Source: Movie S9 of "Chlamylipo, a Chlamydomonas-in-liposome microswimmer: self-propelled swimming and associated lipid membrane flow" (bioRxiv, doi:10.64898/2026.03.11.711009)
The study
The authors enclose living cells of the green alga Chlamydomonas reinhardtii, which beats two flagella, inside giant lipid vesicles (liposomes), and examine the liposome's motion, its membrane, and the fluid inside and outside it.

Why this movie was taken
Fluorescent beads were added to the external fluid, outside the liposome, as tracers of fluid motion. Only beads within a focal depth of about 1 µm are followed. This clip is the median-plane (m-plane) view, the plane perpendicular to the one containing the two flagella. The strain used here is not stated. The right panel is the whole field; the left panel enlarges the red box. Bright spots are beads. Yellow-to-brown lines with dark dots are overlaid bead trajectories; the colour code is not explained, but probably shows time. Brightness was adjusted. The cell and membrane are not labelled in the frames, and front and rear are not marked. Recorded at 600 fps (about 1.7 ms per frame if none were skipped), played at 1/100 speed. No clock or scale bar is printed.

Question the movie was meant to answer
How, if at all, do beads in the fluid outside the liposome move while the enclosed alga is active?

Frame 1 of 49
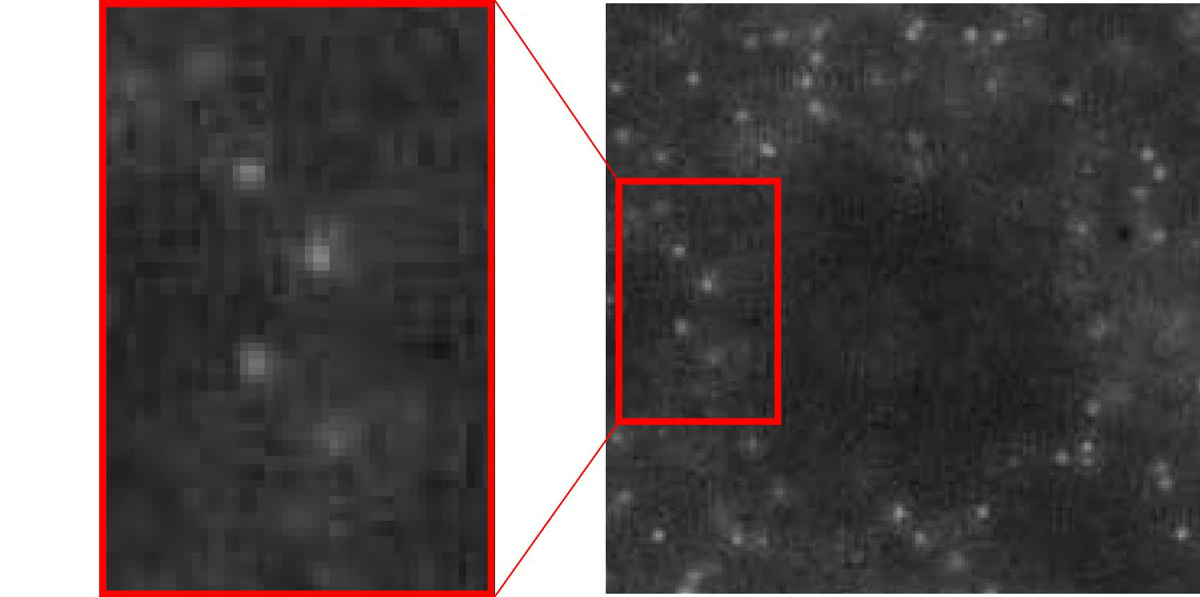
The system is a single Chlamydomonas cell sealed inside a lipid vesicle, with tracer beads only in the fluid outside. The broad, bead-poor dark region is probably the liposome's cross-section, since the membrane should exclude beads; a faint paler oval within it is probably the algal body, but neither membrane nor flagella can be made out. In free-swimming cells, axonemal dyneins, powered by ATP, bend two flagella in a breaststroke at roughly 50 to 60 beats per second, each power stroke pulling the cell forward and each recovery stroke partly undoing it. At this scale viscosity dominates, so outside fluid should move only while something drives it.

Here the flagella cannot touch that fluid directly. Their force must cross a thin, fluid bilayer, either by dragging lipids along the surface or by pushing the membrane out of shape. The beads test whether it gets through, viewed perpendicular to the flagellar plane. At 600 frames per second, a beat of that rate would span about 10 to 12 frames, so back-and-forth motion can be separated from net drift.

For now, several beads lie in focus beside the dark region, including those in the enlarged area, and no trajectories are drawn yet. One still frame cannot show whether the flagella are beating or the fluid is flowing.

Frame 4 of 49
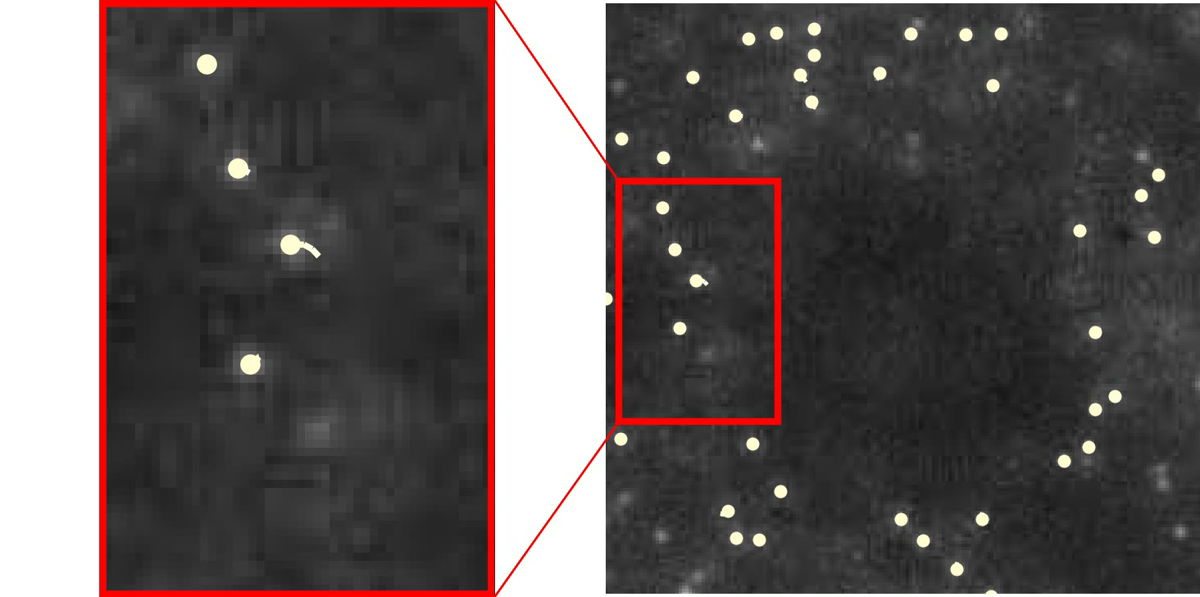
Force from inside the liposome is probably reaching the outer fluid now. The tracked bead closest to the vesicle in the enlarged area shifts away from it by roughly its own image width along a slightly curved path, and its two nearest neighbours, farther out, edge outward by less. Several beads above the vesicle also shift outward together, about half as far as the closest bead, while those on the far side move little, a few of them inward.

A displacement that is strongest beside one stretch of the edge fits the membrane bulging outward there, perhaps as a flagellum or the cell body presses from inside. The whole liposome edging toward that side could contribute, and so could lipids dragged along the surface, since the membrane is unseen. Brownian motion could explain the smallest shifts, but not neighbours above the vesicle moving in step.

Three frame intervals span about 5 ms, less than half a typical beat, so this could be one phase of an oscillation or the start of net drift.

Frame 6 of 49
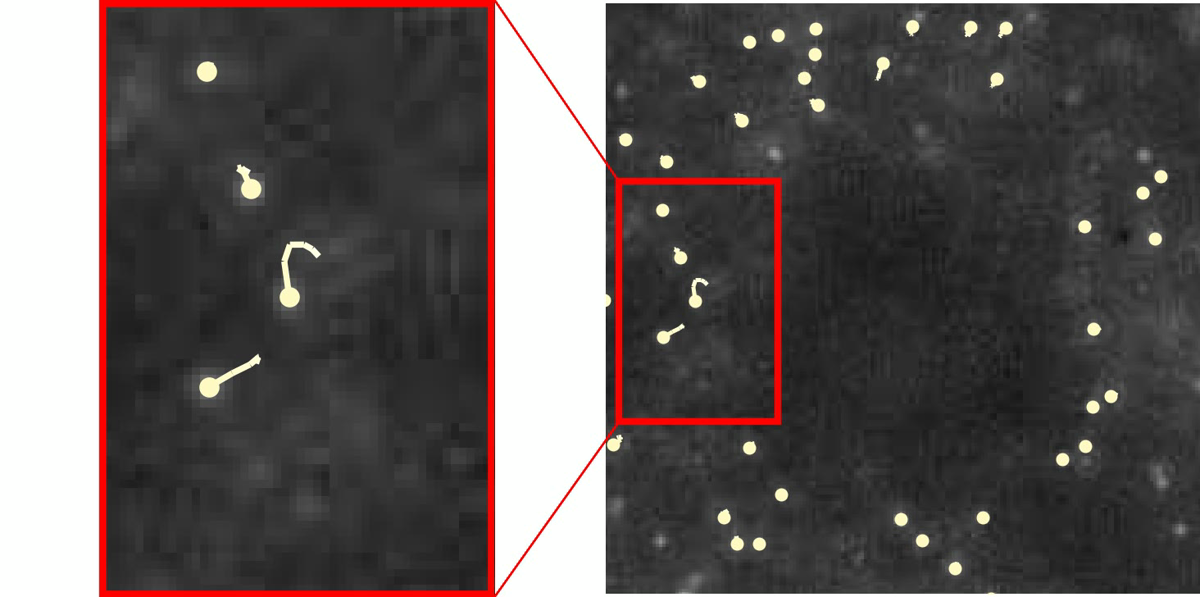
The alga is probably now driving fluid along the liposome surface as well as away from it. In about 3.3 ms, the bead nearest the vesicle turns from outward to roughly parallel with the edge. Of its neighbours, the one behind it follows and edges inward, while the one ahead runs outward. All three take longer steps in the second frame interval, so the flow is still strengthening.

Fluid drawn in, carried along and expelled fits a bulge that shifts along the membrane, which would recede behind and push ahead. Lipids dragged along the surface could also contribute. The single outward push I favoured earlier is therefore too simple.

The response also alternates around the vesicle: beads above it toward the far side shift outward together, those between them and the enlarged area edge inward, and those below the enlarged side move outward. Neighbours moving in step make Brownian motion unlikely. Beads opposite the enlarged area move far less and not all the same way, arguing against simple rigid translation of the liposome. No bead has retraced its path, so net drift remains untested.

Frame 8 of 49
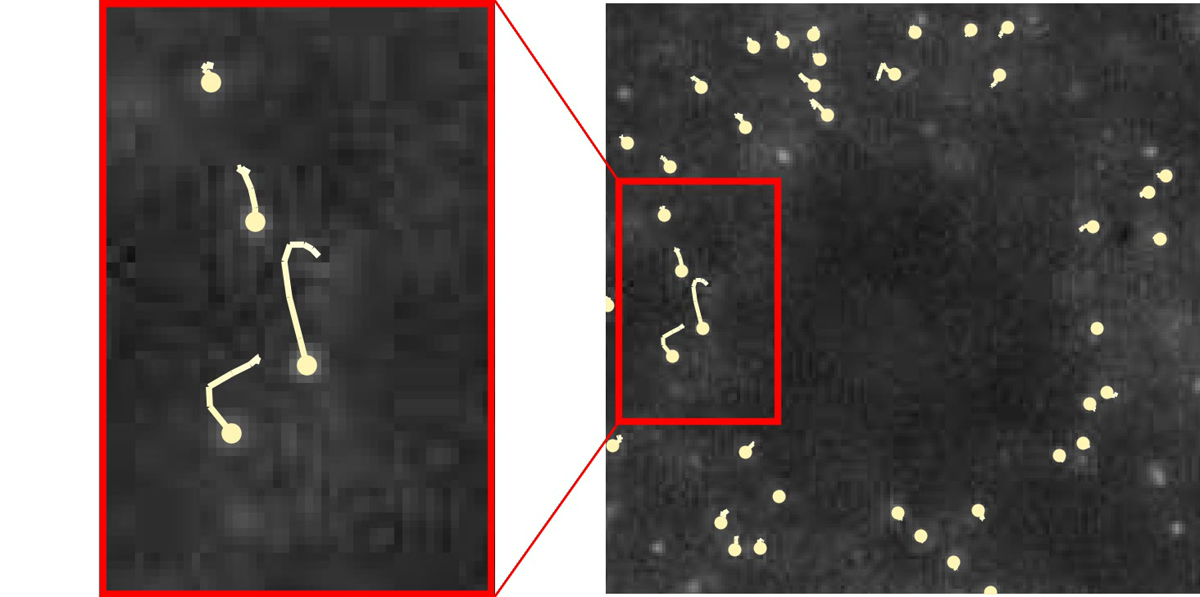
The flow driven by the alga now looks like part of a vesicle-wide shape change. Over about 3.3 ms, neighbouring beads move together in alternating sectors: inward above the vesicle, outward at its upper far side, inward along its lower far side and outward on the remaining side. A vesicle of nearly fixed volume that bulges in some places must retract in others, so this fits membrane deformation better than translation of the whole liposome. The far-side steps are small but coherent.

Beside the enlarged area, the bead that ran outward turns along the edge and then inward, consistent with a bulge passing and the membrane retracting. The nearest bead keeps moving along the edge, fastest in the first interval, then slowing. Lipid dragging probably cannot be excluded there.

Beads above the vesicle that were pushed outward earlier now turn back, one clearly along a displaced path. Reversal within about 12 ms suggests beat-scale forcing, but net drift needs a full cycle.

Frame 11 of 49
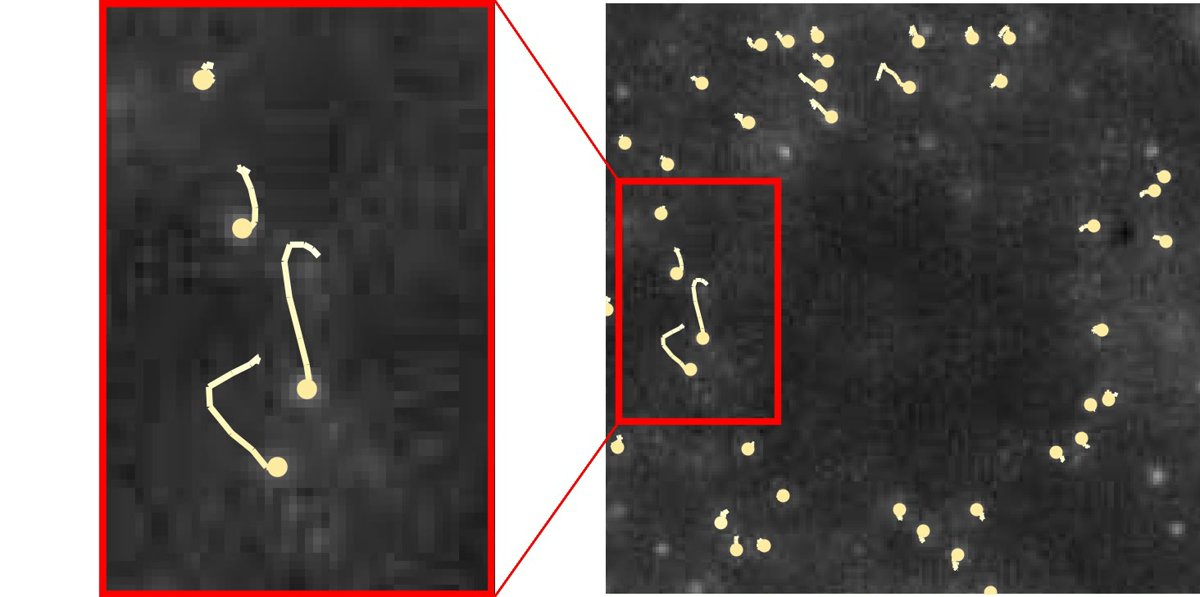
The drive along the enlarged side is now reaching a turning point. The bead nearest the vesicle takes a smaller step in each interval and almost stops. Without inertia, fluid halts as soon as the local push does, so the membrane or lipids there have probably nearly stopped moving. The bead ahead keeps moving inward, also slowing, while the one behind turns outward.

The sectors have also changed. Beads below the vesicle, pushed outward earlier, now go back inward, while those above keep moving inward and toward the far side, where several beads edge outward. Squeezing from above and below with bulging elsewhere still fits a deforming vesicle of nearly fixed volume.

About 17 ms has passed since the start, roughly one typical beat, yet the nearest bead lies well along the edge from its starting point. Its outward-then-along path has not been retraced, which hints at a non-reciprocal drive that could leave net transport. The actual beat period is unseen, however, so a return stroke may still follow.

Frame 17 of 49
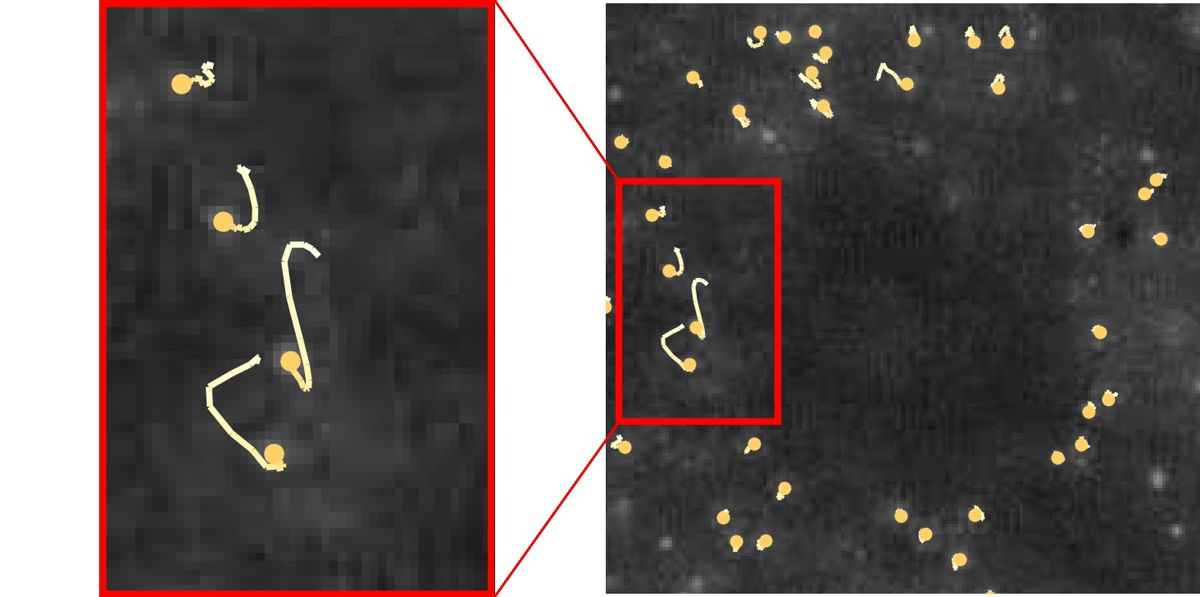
The driven fluid beside the enlarged area now reverses, but the return is weak. The nearest bead almost halts for two or three frames, then moves backward and outward before slowing again. Over 10 ms it recovers only about a fifth of its earlier run along the edge, on a path shifted away from the vesicle. The bead ahead also turns back slightly, while the two behind drift outward.

The sectors largely flip too: several beads above the vesicle move outward, far-side beads edge inward, and beads below its middle and far side move outward. This fits the membrane relaxing under tension, or being pushed differently by the flagella's recovery stroke; neither is visible.

Viscous fluid retraces its path if the boundary does, whatever the speed. The offset return therefore suggests that the membrane or its lipids follow a different sequence on the way back, as net transport requires. A further return could still shrink the displacement, and repeated cycles are needed to establish sustained drift.

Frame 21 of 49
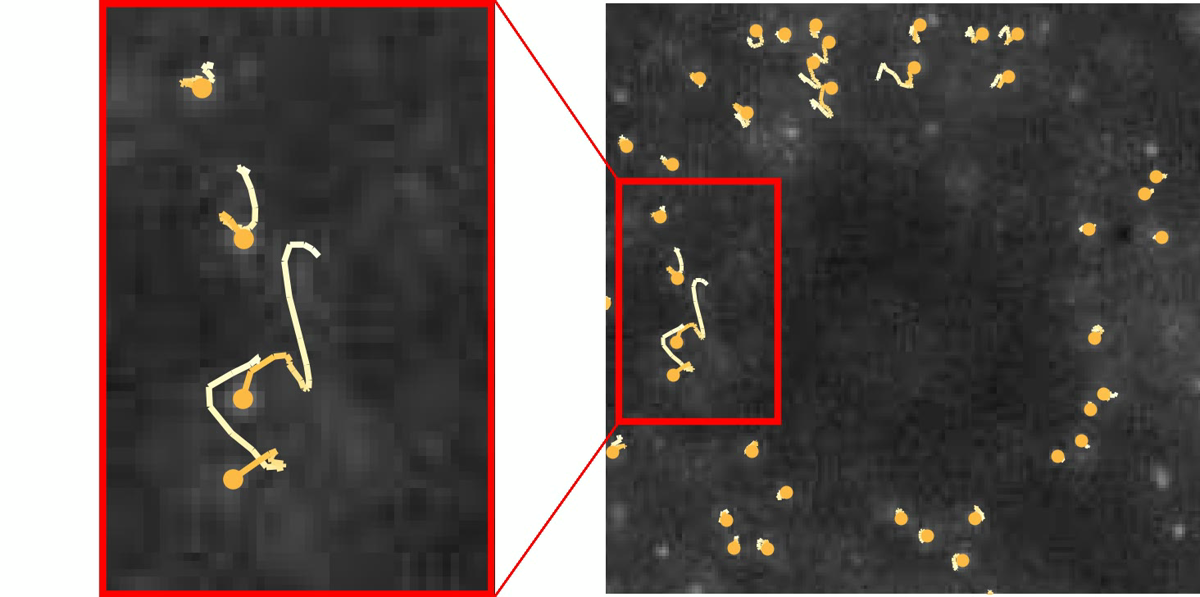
The alga is probably starting a second drive cycle. After a last small backward step, the nearest bead swings outward, then turns forward along the vesicle edge, repeating the order of its first run. The bead ahead is pushed outward and forward, while the two behind turn inward, as they would if a bulge travelled along the membrane, pushing fluid ahead and drawing it in behind. Above the vesicle, beads move outward and toward the far side, so the shape change again reaches well beyond the enlarged area.

The first push began about 17 frames ago. If no frames were skipped, the period is near 28 ms, about 35 cycles per second. That would make the cycle longer than my earlier assumption, so the reading around frame 11 was mid-cycle. A slower beat in confinement is possible, but the flagella are unseen.

The nearest bead starts this cycle well forward of its origin and farther from the vesicle. One cycle therefore left net displacement here, probably because the membrane's sequence is non-reciprocal.

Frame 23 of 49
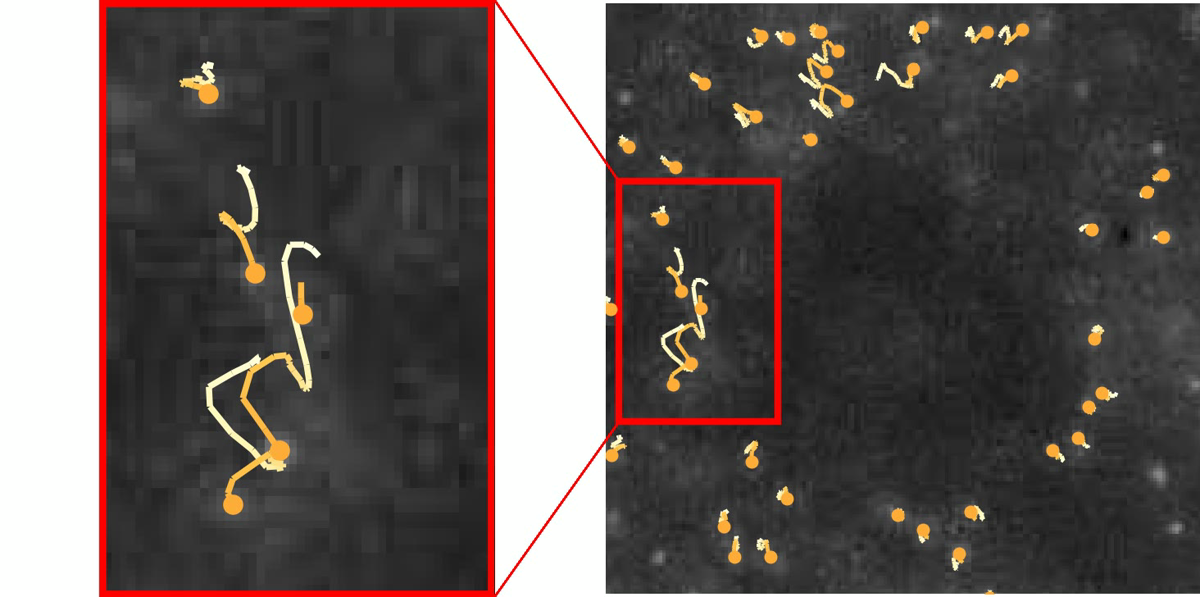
The alga is now driving the second cycle at full strength, and the vesicle repeats its shape change. Within 3.3 ms, beads above the vesicle move inward and toward the far side. Those at its upper far side move outward, those along its lower far side and below its middle move inward, and those below the enlarged side move outward. This nearly matches the sectors seen around frame 8, supporting a cycle of about 15 to 17 frames.

The once-nearest bead runs forward and inward, taking a shorter second step. It now follows a path shaped like the first-cycle path of the bead ahead, which itself turns from outward to forward. The bead behind runs forward too, and a newly tracked bead moves along the stretch where the first forward run occurred. The membrane drive probably stays put while fluid advances through it, stepwise, one cycle at a time. The new bead probably entered the thin focal layer from another depth, so flow across this plane is possible.

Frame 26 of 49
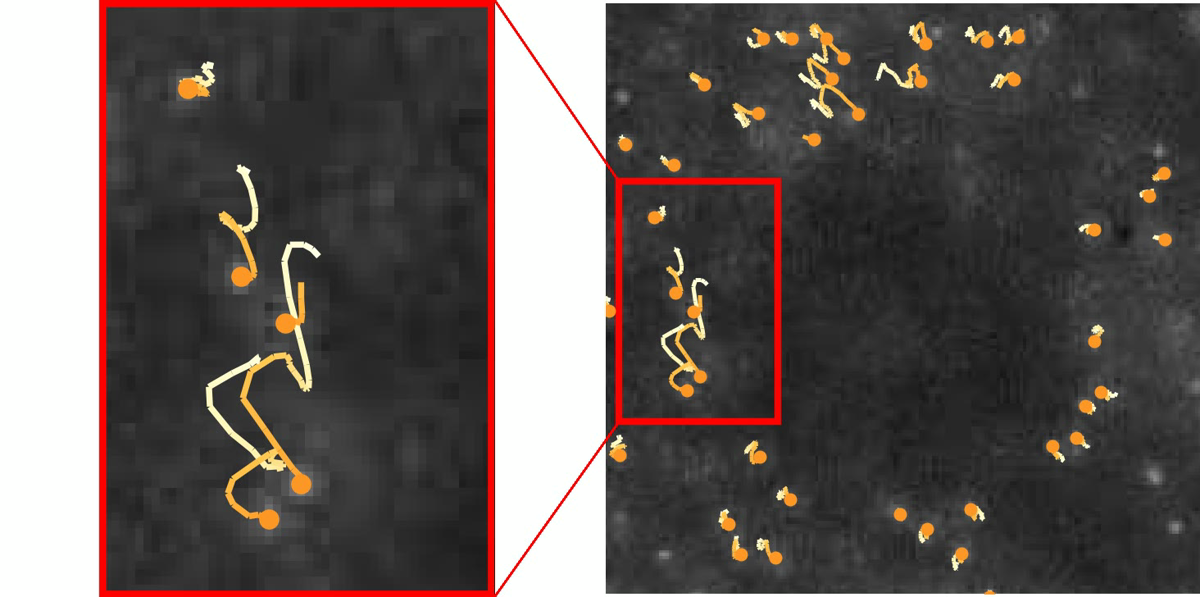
The alga's drive is again reaching the end of its forward phase. Over 5 ms, the once-nearest bead takes ever shorter steps forward and inward. The bead ahead turns from forward to inward, and the two behind, including the newly tracked one, stop advancing and turn outward. The turn comes almost together rather than bead by bead, as expected in viscous fluid, which follows the boundary without delay.

Around the vesicle, beads above still move inward, some toward the far side, where shifts are small and mostly outward. Those below the enlarged side turn from outward to inward. This repeats the frame 11 pattern about 15 frames later, supporting a cycle near 25 to 28 ms and a membrane sequence that recurs in place.

The once-nearest bead's second run is about as long as its first, carrying it nearly twice as far from its origin. Transport is therefore accumulating so far, although the second return has yet to subtract its share.

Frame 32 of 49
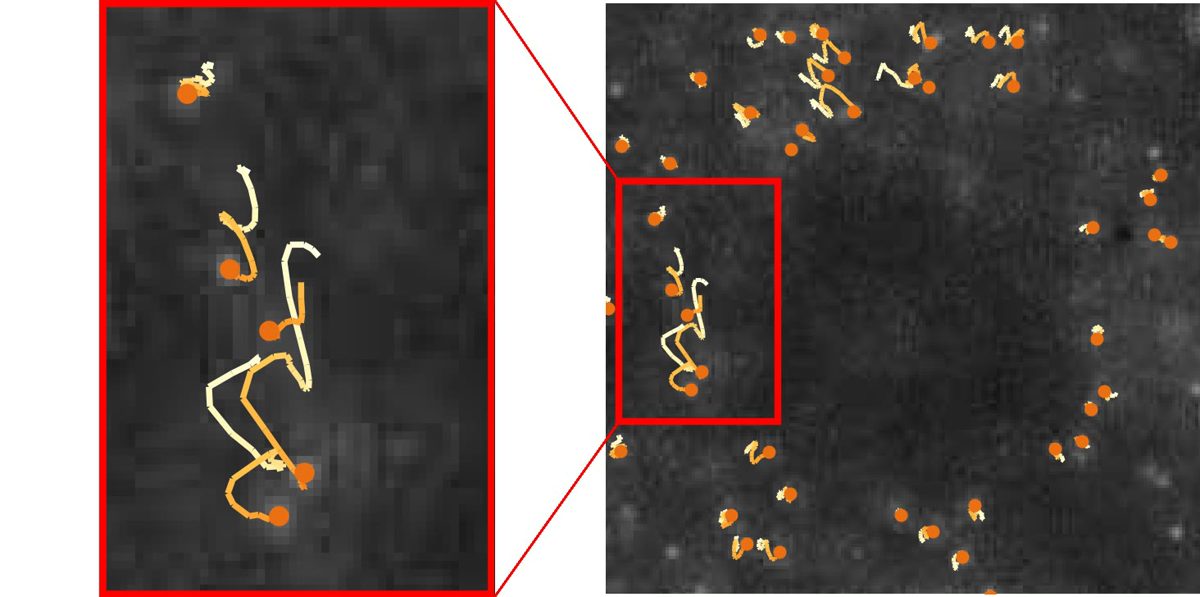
The alga's forward drive has ended, and the second return is beginning, again weakly. The once-nearest bead makes one last small forward step, almost stops for about three frames, then moves backward over the last two. The bead ahead creeps inward and turns back only at the end. The two beads behind shift outward early and pause, and the farther one then resumes moving outward and backward. The pause probably marks the membrane nearly at rest before the drive changes direction.

Around the vesicle, several beads above it on the enlarged side move outward, those below that side move inward, and lower far-side beads edge outward. This only partly matches the first return, so the vesicle may not repeat its shape exactly, or this is an earlier phase.

So far the return has undone only about an eighth of the second run. Most of the gain therefore remains, probably because the membrane does not retrace its forward sequence, but the return is unfinished.

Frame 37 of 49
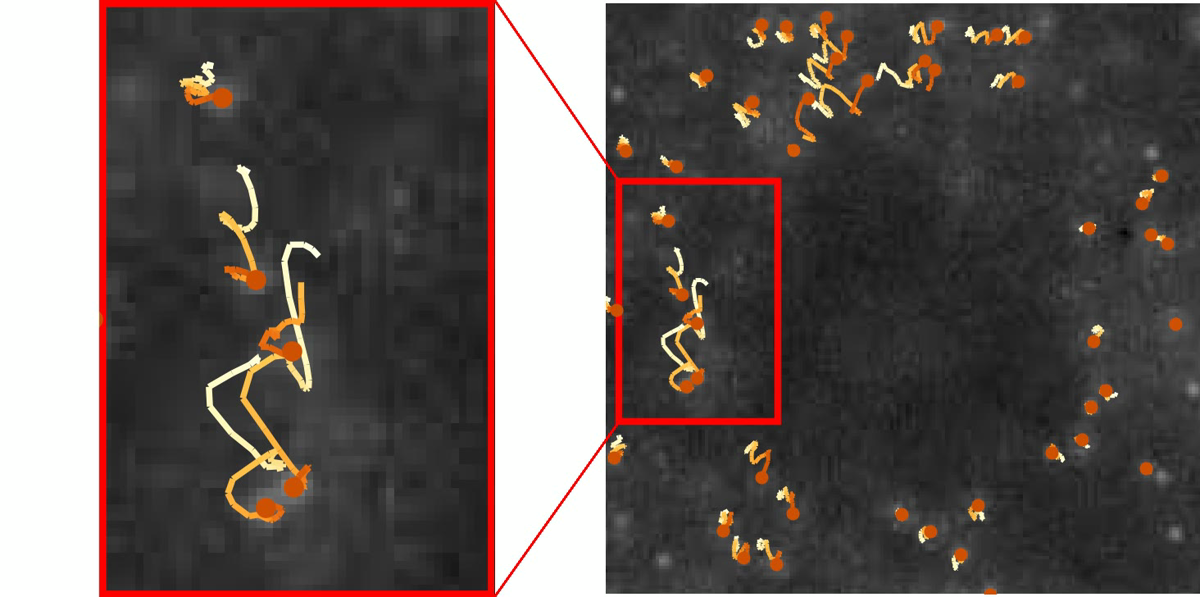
The alga is probably starting a third drive cycle, but the push now lands elsewhere. For two frames the return continues weakly; then, within about 5 ms, beads above the vesicle are pushed outward about twice as far as in the second cycle, several also toward the far side, and beads below the enlarged side move strongly outward. Beside the enlarged area the push has weakened: the once-nearest bead and the bead ahead swing outward only about a third as far as last time, while the beads behind are drawn inward. The start comes 16 frames after that at frame 21, again giving a cycle near 27 ms.

The second return undid only about a fifth of the once-nearest bead's second run, much like the first. Two cycles have therefore left net forward transport, as expected if the membrane's sequence is non-reciprocal; random bead motion would not keep this rhythm.

The newly tracked bead moves inward near where the once-nearest bead swung outward last cycle. The outward push has probably moved from the enlarged side to the flanks on either side of it, so my idea that the drive stays put is too simple. The cell may be turning inside, although bead depth also matters.

